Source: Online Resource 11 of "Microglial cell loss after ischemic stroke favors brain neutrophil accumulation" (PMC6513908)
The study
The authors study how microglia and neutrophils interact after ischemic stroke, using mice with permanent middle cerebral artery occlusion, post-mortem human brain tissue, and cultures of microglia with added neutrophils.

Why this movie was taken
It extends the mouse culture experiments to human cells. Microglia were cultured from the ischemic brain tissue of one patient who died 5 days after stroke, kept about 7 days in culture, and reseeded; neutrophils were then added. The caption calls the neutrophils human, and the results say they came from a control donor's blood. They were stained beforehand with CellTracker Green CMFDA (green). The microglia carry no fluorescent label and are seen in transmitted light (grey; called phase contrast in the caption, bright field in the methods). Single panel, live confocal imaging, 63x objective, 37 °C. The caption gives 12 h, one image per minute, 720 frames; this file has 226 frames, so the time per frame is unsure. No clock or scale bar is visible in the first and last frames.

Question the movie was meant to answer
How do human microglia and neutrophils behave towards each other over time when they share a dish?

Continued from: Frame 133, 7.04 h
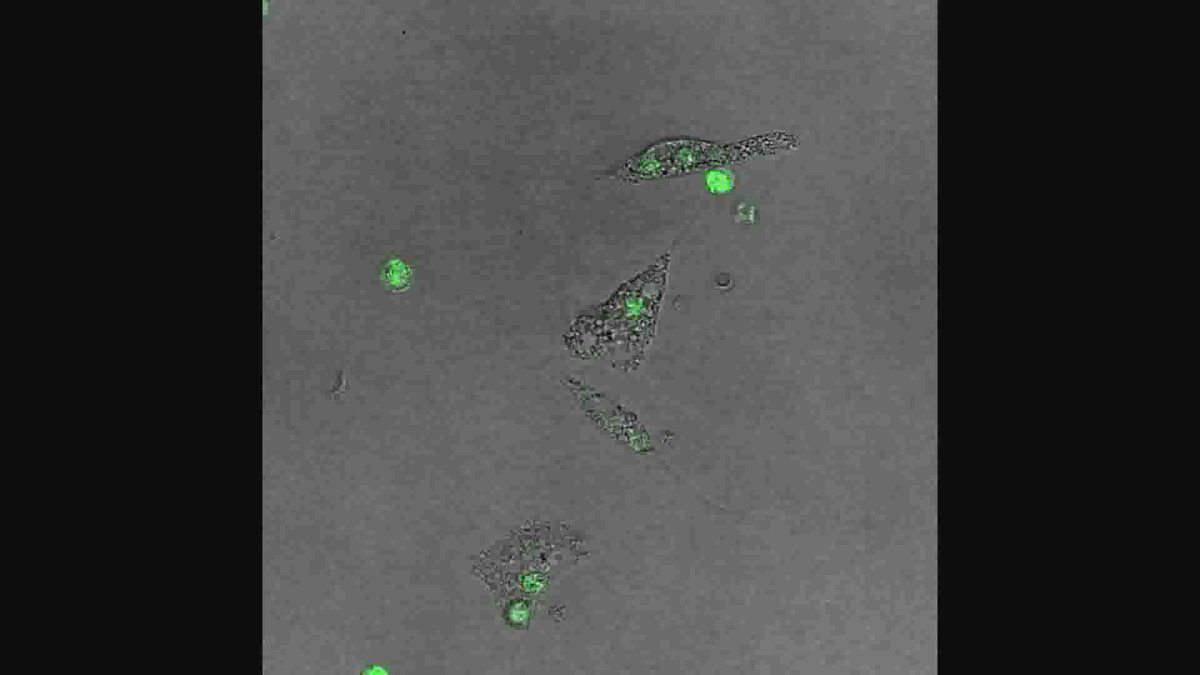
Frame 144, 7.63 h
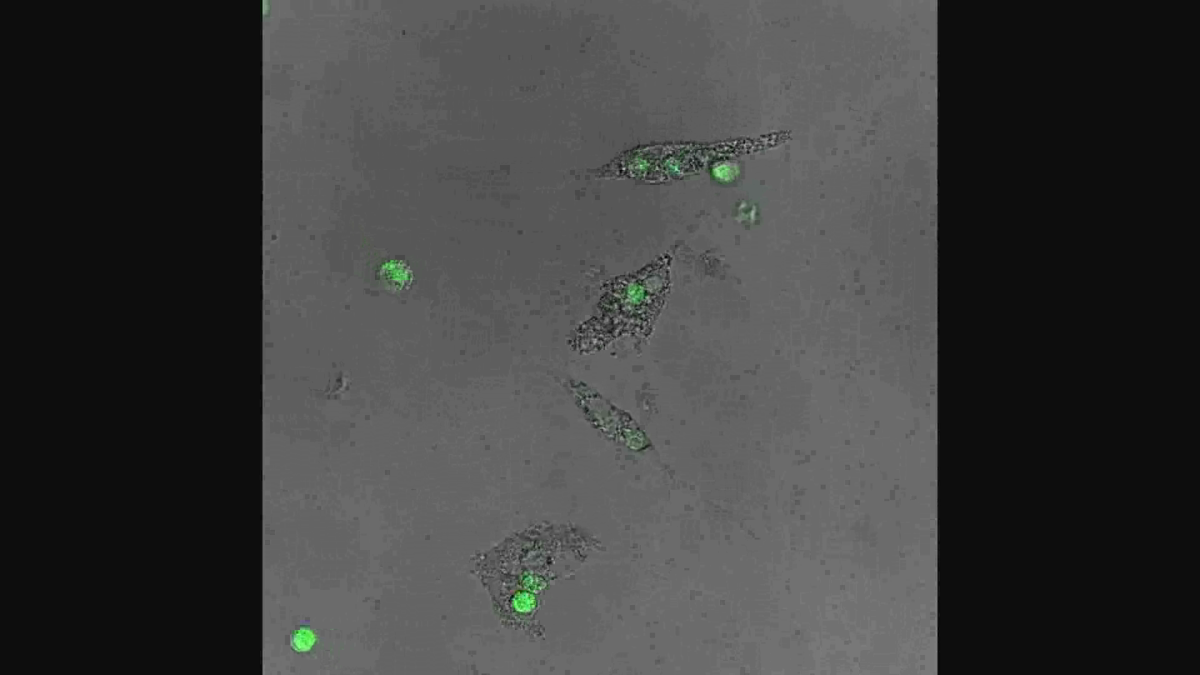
The lowest microglia now has stronger evidence for capturing its second neutrophil. Until about 7.36 h the neutrophil stays at the margin, dark-rimmed and bright; it then moves inward, and by 7.63 h it lies against the first neutrophil, with microglial cytoplasm extending beyond it. This fits a phagocytic cup that stalled and then closed, probably with actin-myosin drawing the cargo in, although a neutrophil lying on the cell is not excluded. It keeps its label, so no digestion shows yet, while the first, inside for about an hour and a half, is grainy and has about half its entry brightness.

The uppermost microglia re-engages its flanking neutrophil, which shrinks at the margin by 7.36 h, then becomes round, smooth and paler, pressed into the outline. A similar episode reversed earlier, so this is renewed capture or climbing, not established uptake. The patchy neighbour stays patchy and uneaten, further favouring dye loss or death.

The central microglia narrows and carries both meals with it, the compact labelled one and the pale disc beside it. Not every neutrophil is drawn in: one newly entering travels past the lowest microglia, and an isolated one stays put.

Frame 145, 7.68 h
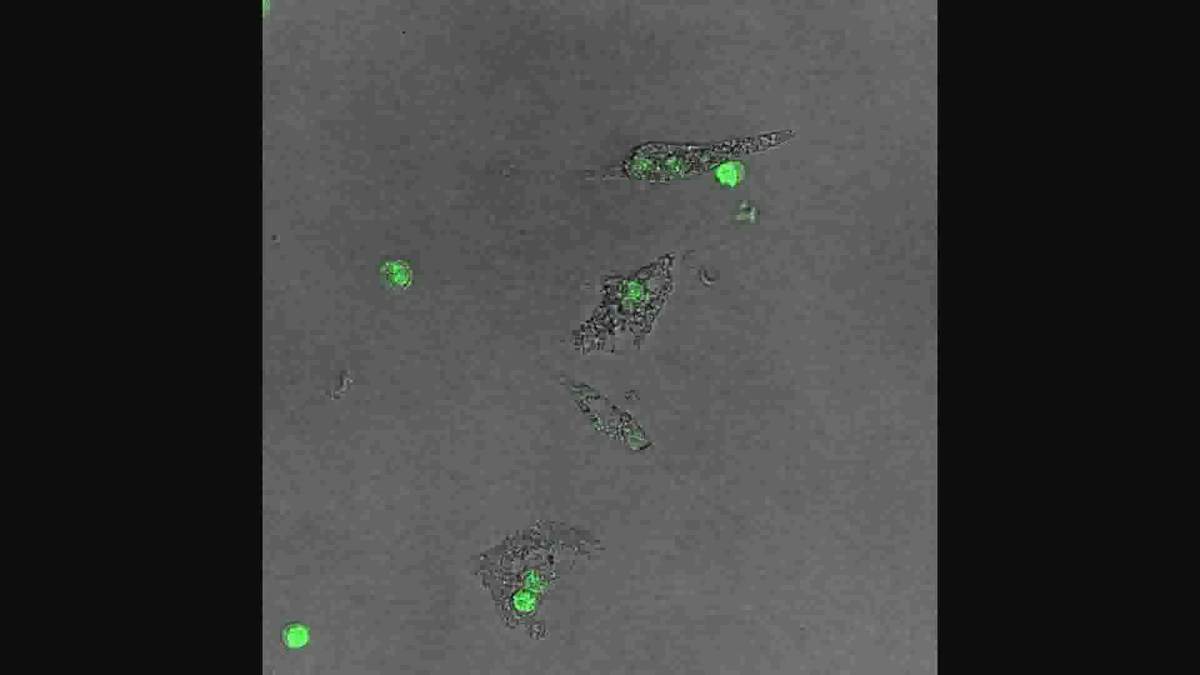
The uppermost microglia again fails to complete its capture of the flanking neutrophil. The neutrophil turns from pale to bright and round within minutes and sits slightly farther out, still touching the margin, so the renewed engagement I described was reversible. Such rapid recovery argues against dye loss or digestion and fits a living neutrophil that was briefly lifted or tilted out of focus while adhering to the microglia. The microglia keeps its two grainy, labelled neutrophils, and its end nearest them looks blunter, probably because it has pulled in the short probing tip; image compression also coarsens fine processes here, so this is tentative.

The other captures hold. The lowest microglia retains both neutrophils side by side, still labelled, and the central microglia keeps its cargo, with no visible step in clearance over so short an interval. The patchy neighbour remains uneaten, while the neutrophil that passed the lowest microglia moves slightly farther away, so it is still not being drawn in.

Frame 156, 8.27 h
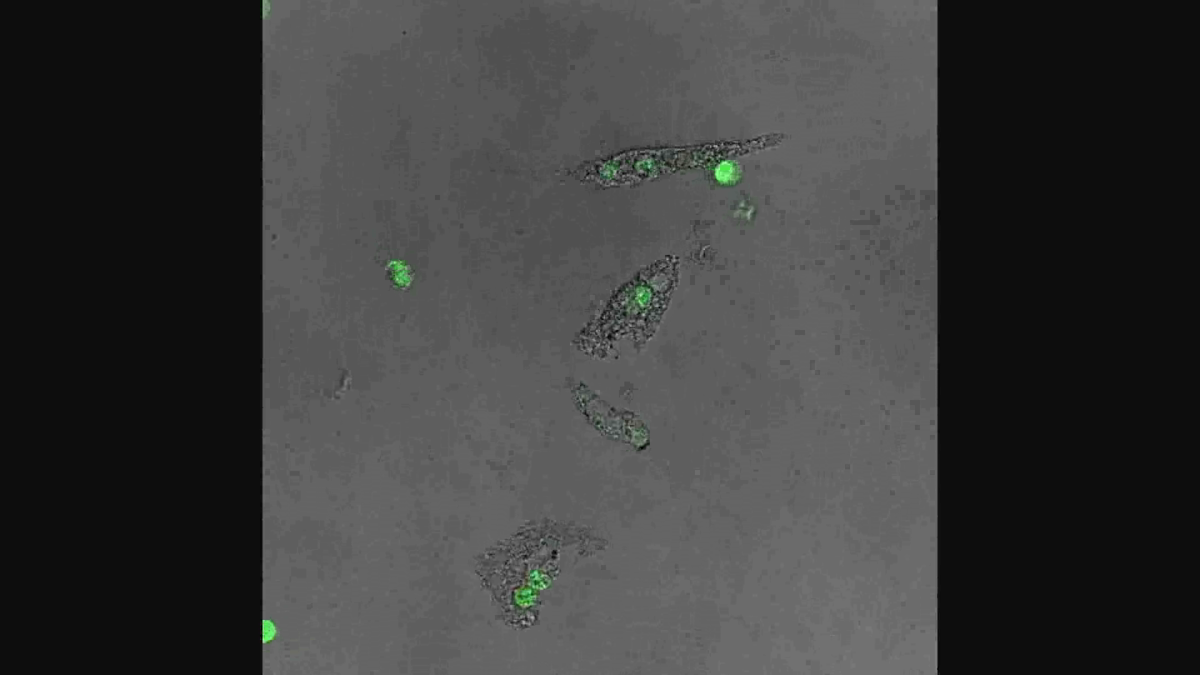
The uppermost microglia is moving on with its cargo rather than finishing its third capture. It rebuilds a pointed tip by 7.89 h, then stretches its body that way as its opposite process shortens slightly, probably through actin-driven protrusion with contraction behind. Both internal neutrophils travel with the cell body and separate slightly, staying small and patchy, which further favours enclosed phagosomes over neutrophils resting on top. The flanking neutrophil remains bright, round and outside, so adhesion alone has not led to engulfment.

In the lowest microglia, the second captured neutrophil turns smaller and grainier from about 8.00 h, resembling earlier internalised cargo. An isolated neutrophil that no microglia has touched dims and becomes ragged over the same minutes, by nearly as much, so ageing, bleaching or focus could explain the change as well as phagosome maturation.

The central microglia keeps its compact, labelled first meal beside the pale disc of its second. The spindle-shaped cell withdraws its fine process and rounds that end. Meanwhile the neutrophil that passed the lowest microglia reaches the field edge, uncaptured.

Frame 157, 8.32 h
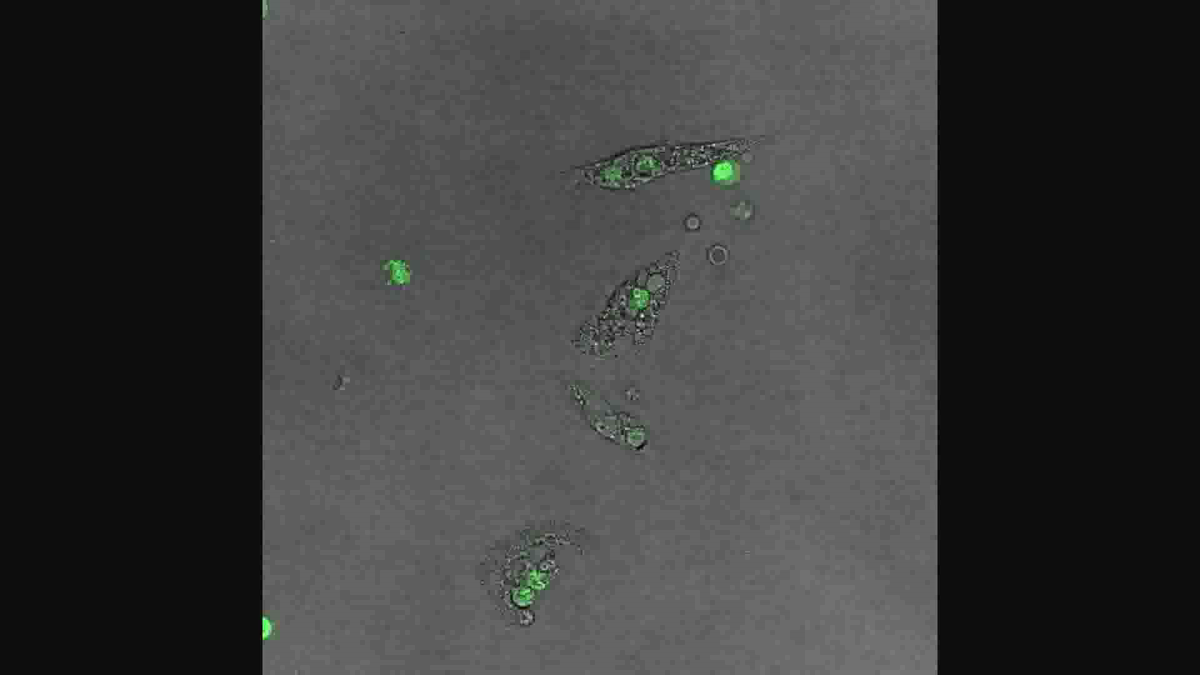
The microglia are holding their cargo, with no new capture or release visible over these few minutes. Outlines and granules change together across all four cells, so the focal plane has probably shifted, and the apparent thinning of the lowest microglia should not be read as retraction.

The new plane shows more of the phagocytes' interior. In the uppermost and lowest microglia, labelled neutrophils lie among rounded, dark-rimmed compartments, which modestly favours phagosomes over neutrophils resting on top. The spindle-shaped microglia shows a weakly labelled, rimmed body at its rounded end, so its cargo may not be as fully scattered as I suggested. In the central microglia the second meal is now a smooth, sharply bounded disc beside the labelled first one, as expected of an emptied cell lying in its own vacuole; it still carries a little more label than the unlabelled zones of this cell.

Two unlabelled spheres between the upper and central microglia lie where blurred material was already present; they may be shed blebs or cell remnants. The flanking neutrophil remains bright and outside.

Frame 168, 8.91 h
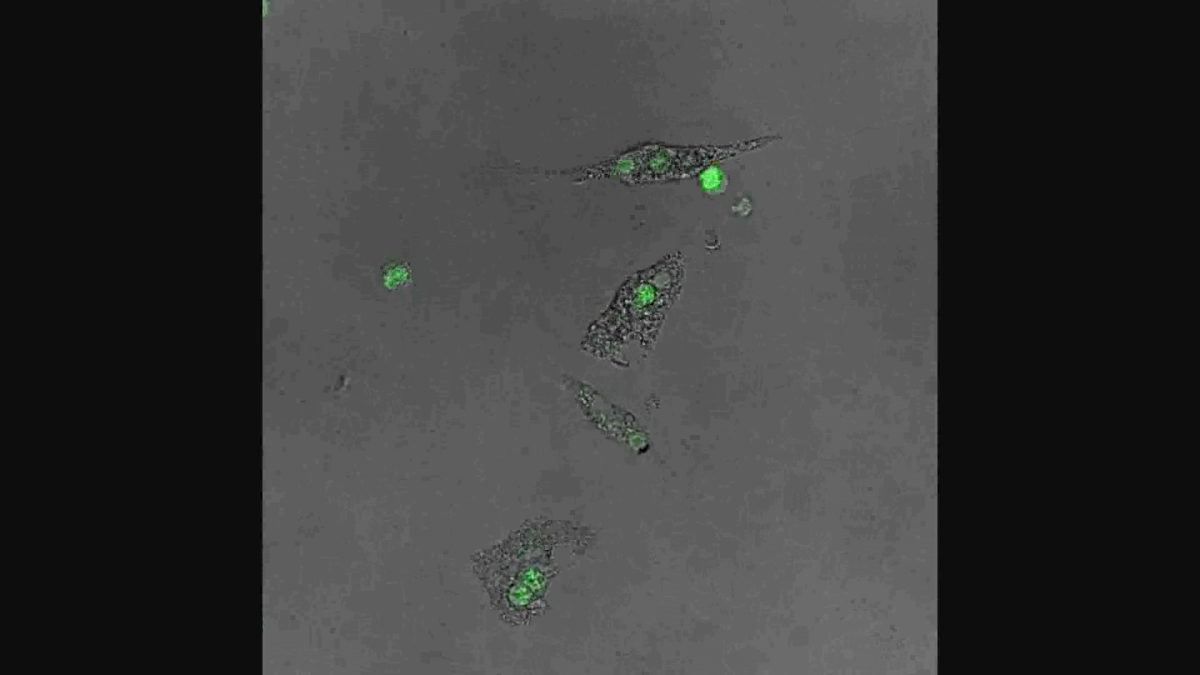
The uppermost microglia engages its flanking neutrophil again without keeping it. The neutrophil shrinks against the margin by 8.53 h and is a pale, refractile body with almost no visible CellTracker at 8.64–8.80 h, then returns bright and round outside by 8.91 h. Its recovered label rules out lasting dye loss or digestion; repeated tilting out of focus while adherent is likeliest, though a phagocytic cup that opens again is possible. Meanwhile the microglia sends a long, very thin process from its opposite end, probably actin-driven probing, and shifts its body and both grainy neutrophils slightly back toward the adherent one, so its earlier advance did not hold.

The lowest microglia is broad again, confirming that its thinning was a focus effect. Its two neutrophils look rounder. Their label falls slightly, but no faster than in the isolated neutrophil that no microglia has touched, so it does not show phagosome maturation. The central microglia also retains bright, compact cargo. The spindle-shaped cell's rimmed, faintly labelled body persists, favouring a retained phagosome. The neutrophil at the field edge leaves uncaptured.

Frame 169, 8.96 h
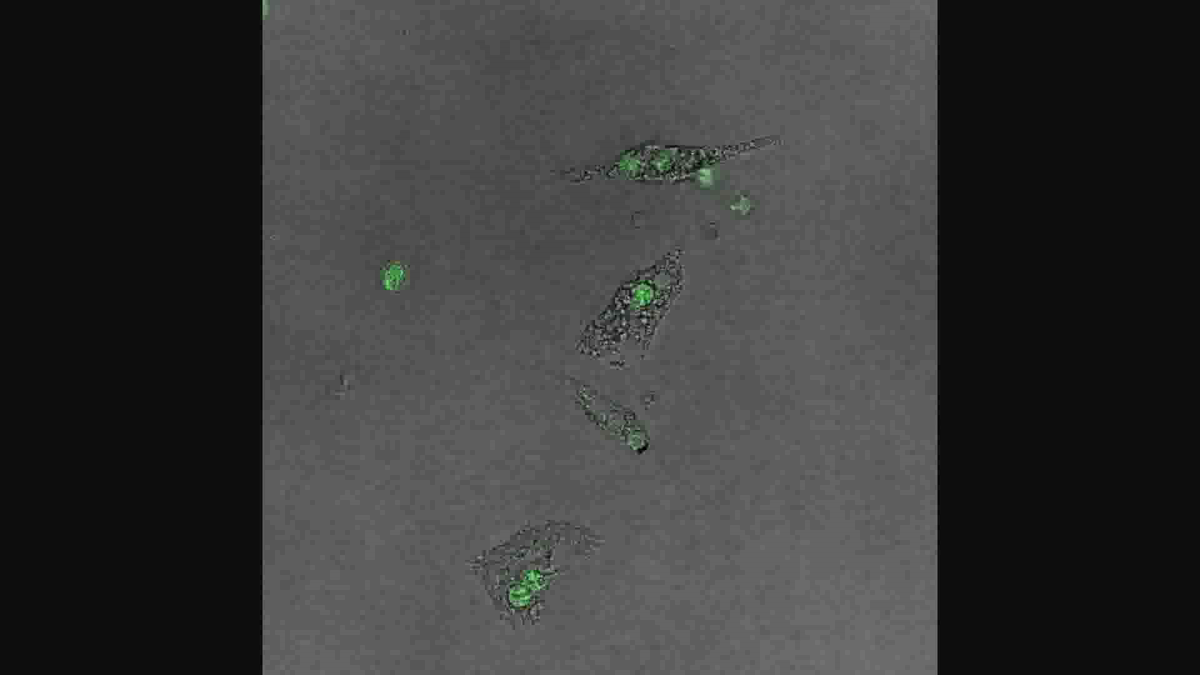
The flanking neutrophil has again lifted or tilted out of focus while still held at the uppermost microglia's edge. Within minutes of returning bright and round, it is a pale, blurred body with a diffuse halo of CellTracker. That halo fits a cell above or below the focal plane better than one losing dye or being digested, and the neutrophils inside the microglia stay sharp, so this is not a shift of the whole field. It has not crossed the margin, so this looks like another round of adhesion without uptake, probably a living neutrophil moving on its contact, although a phagocytic cup trying again is possible.

The uppermost microglia's long, thin process now seems shorter, but this coarser image may simply hide it. All four microglia keep their labelled cargo, with no visible step in clearance. The patchy neighbour, still uneaten, shows a short projection, so its death is less certain than I suggested.

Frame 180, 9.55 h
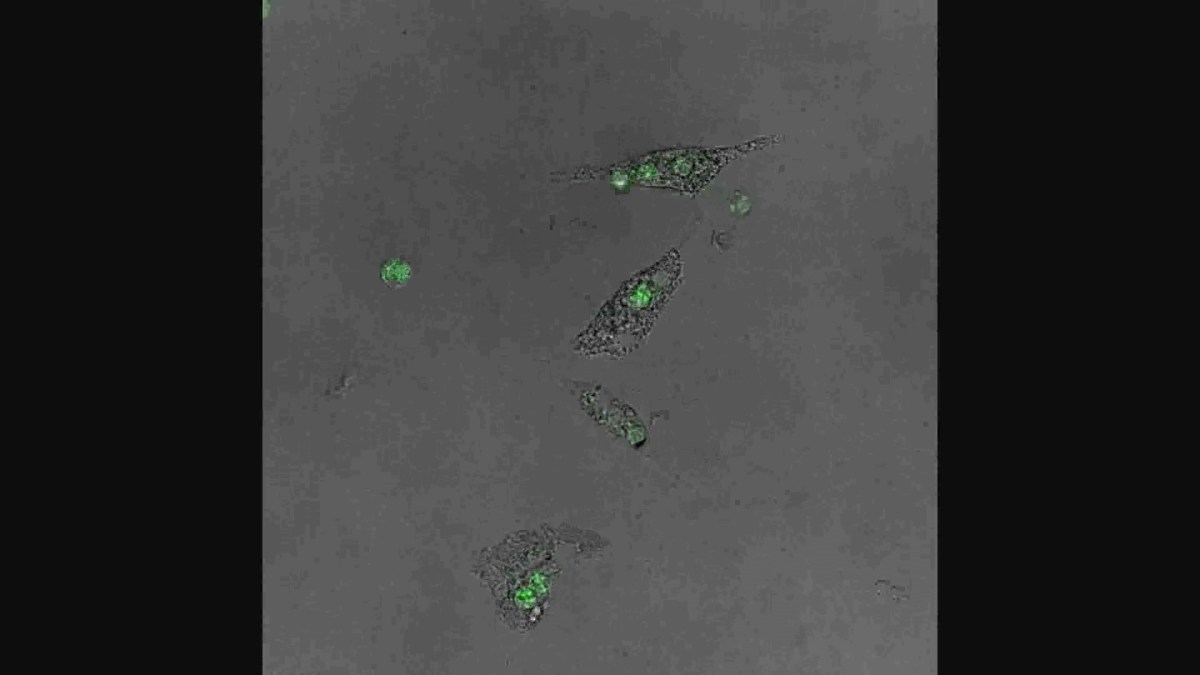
The flanking neutrophil is crawling along the uppermost microglia, so it is alive and motile on the surface rather than held in one cup. Over the interval it travels nearly three of its own diameters along the margin, bright and round from 9.07 h apart from a brief dip, quickly at first and more slowly after 9.17 h. The microglia's two internal neutrophils shift slightly the opposite way with its cell body, so the migration is the neutrophil's own, probably integrin-based. This weakens my idea of a phagocytic cup reopening at a fixed site. From 9.44 h it shrinks, and by 9.55 h it is pale and refractile at the base of the opposite process. Similar episodes reversed, so uptake remains unproven.

The central microglia narrows its broad lower end and extends a fine process from its upper tip toward the uppermost cell, resuming its probing with cargo aboard. In the lowest microglia both neutrophils look patchier beside rounded compartments; phagosome maturation is plausible, but a focus change could look alike, and the free isolated neutrophil is also fading.

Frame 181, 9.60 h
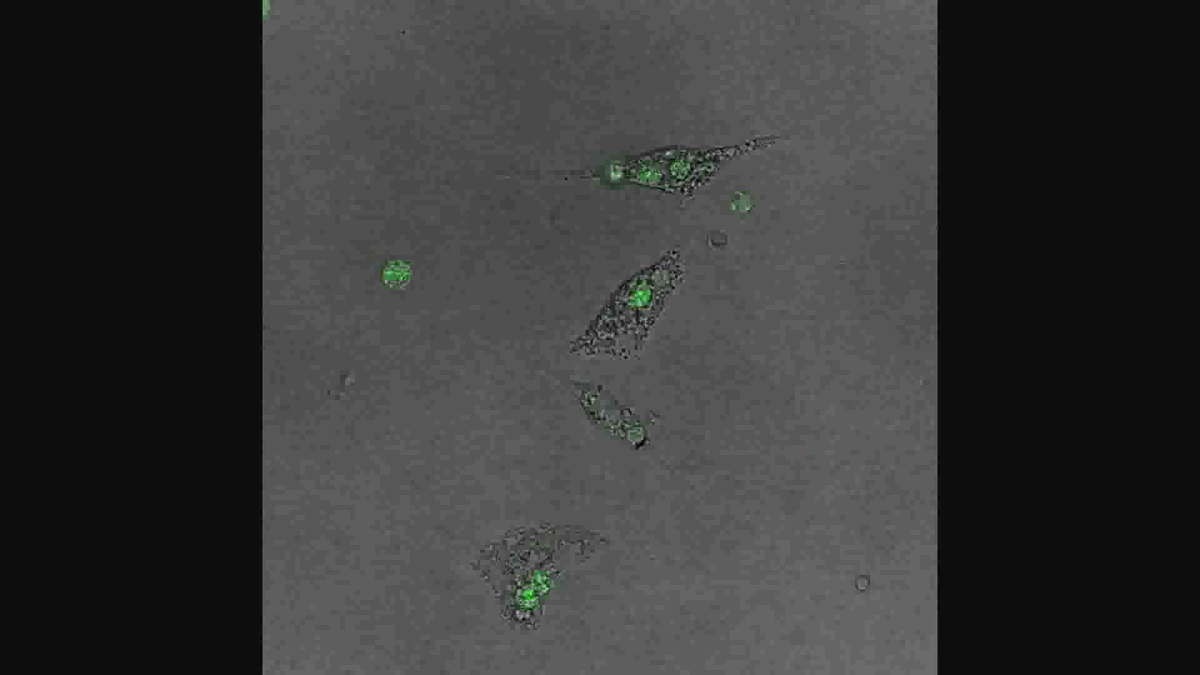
The flanking neutrophil has moved from the side of the uppermost microglia onto the axis of its opposite process, where the cell body narrows. It is still pale and refractile, now with a diffuse halo of CellTracker, while the microglia's two internal neutrophils stay grainy and in focus. The halo again fits a cell raised above the focal plane, probably climbing over the process base. A phagocytic cup drawing it in at the same spot is also possible, and its more central position makes capture somewhat more plausible than before. Earlier episodes like this reversed, so uptake is still unproven.

Beyond the neutrophil, the microglia's process looks thinner and reaches farther as a fine thread, suggesting continued probing, although the coarser image makes its width uncertain. The central microglia's fine upper process is no longer visible, perhaps for the same reason. All four microglia keep their labelled cargo, with no clear step in clearance.

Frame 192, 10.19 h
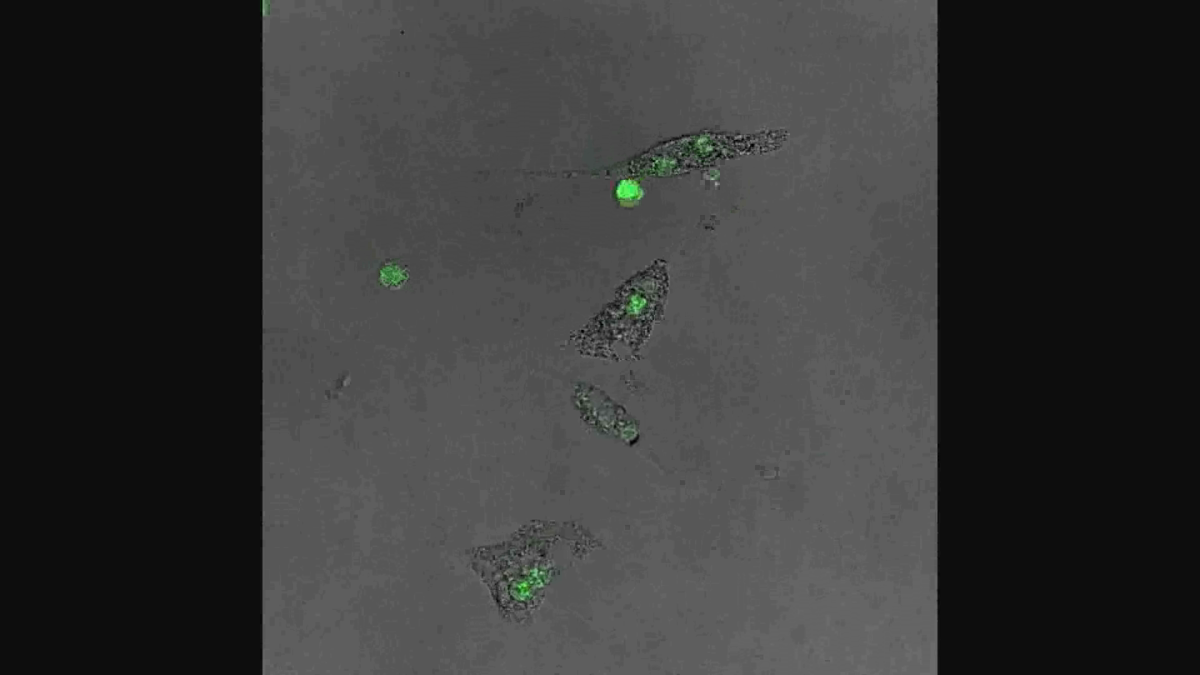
The uppermost microglia has again failed to take in its adherent neutrophil, so the more central position I read as favouring capture was misleading. The neutrophil leaves the process axis by 9.81 h and settles beside its base, still pale and hazy. By 10.08 h it is bright, round and clearly outside, which fits a living cell climbing over the process and coming back into focus.

The microglia meanwhile slims and shifts its body the other way, thickening that end as its trailing thread persists. Its two grainy neutrophils travel with it and spread apart, as enclosed cargo would, probably carried by actin-myosin-driven migration. Its weakly labelled neighbour is a round cell away from the margin until 10.08 h, then within a few minutes lies about one diameter nearer, small and close to the microglia's edge. Crawling, or being pulled in, is plausible, but no cup or connecting process is visible.

The spindle-shaped microglia extends a fine thread from its labelled end, away from the central cell. The central and lowest microglia keep labelled cargo, with no visible step in clearance.

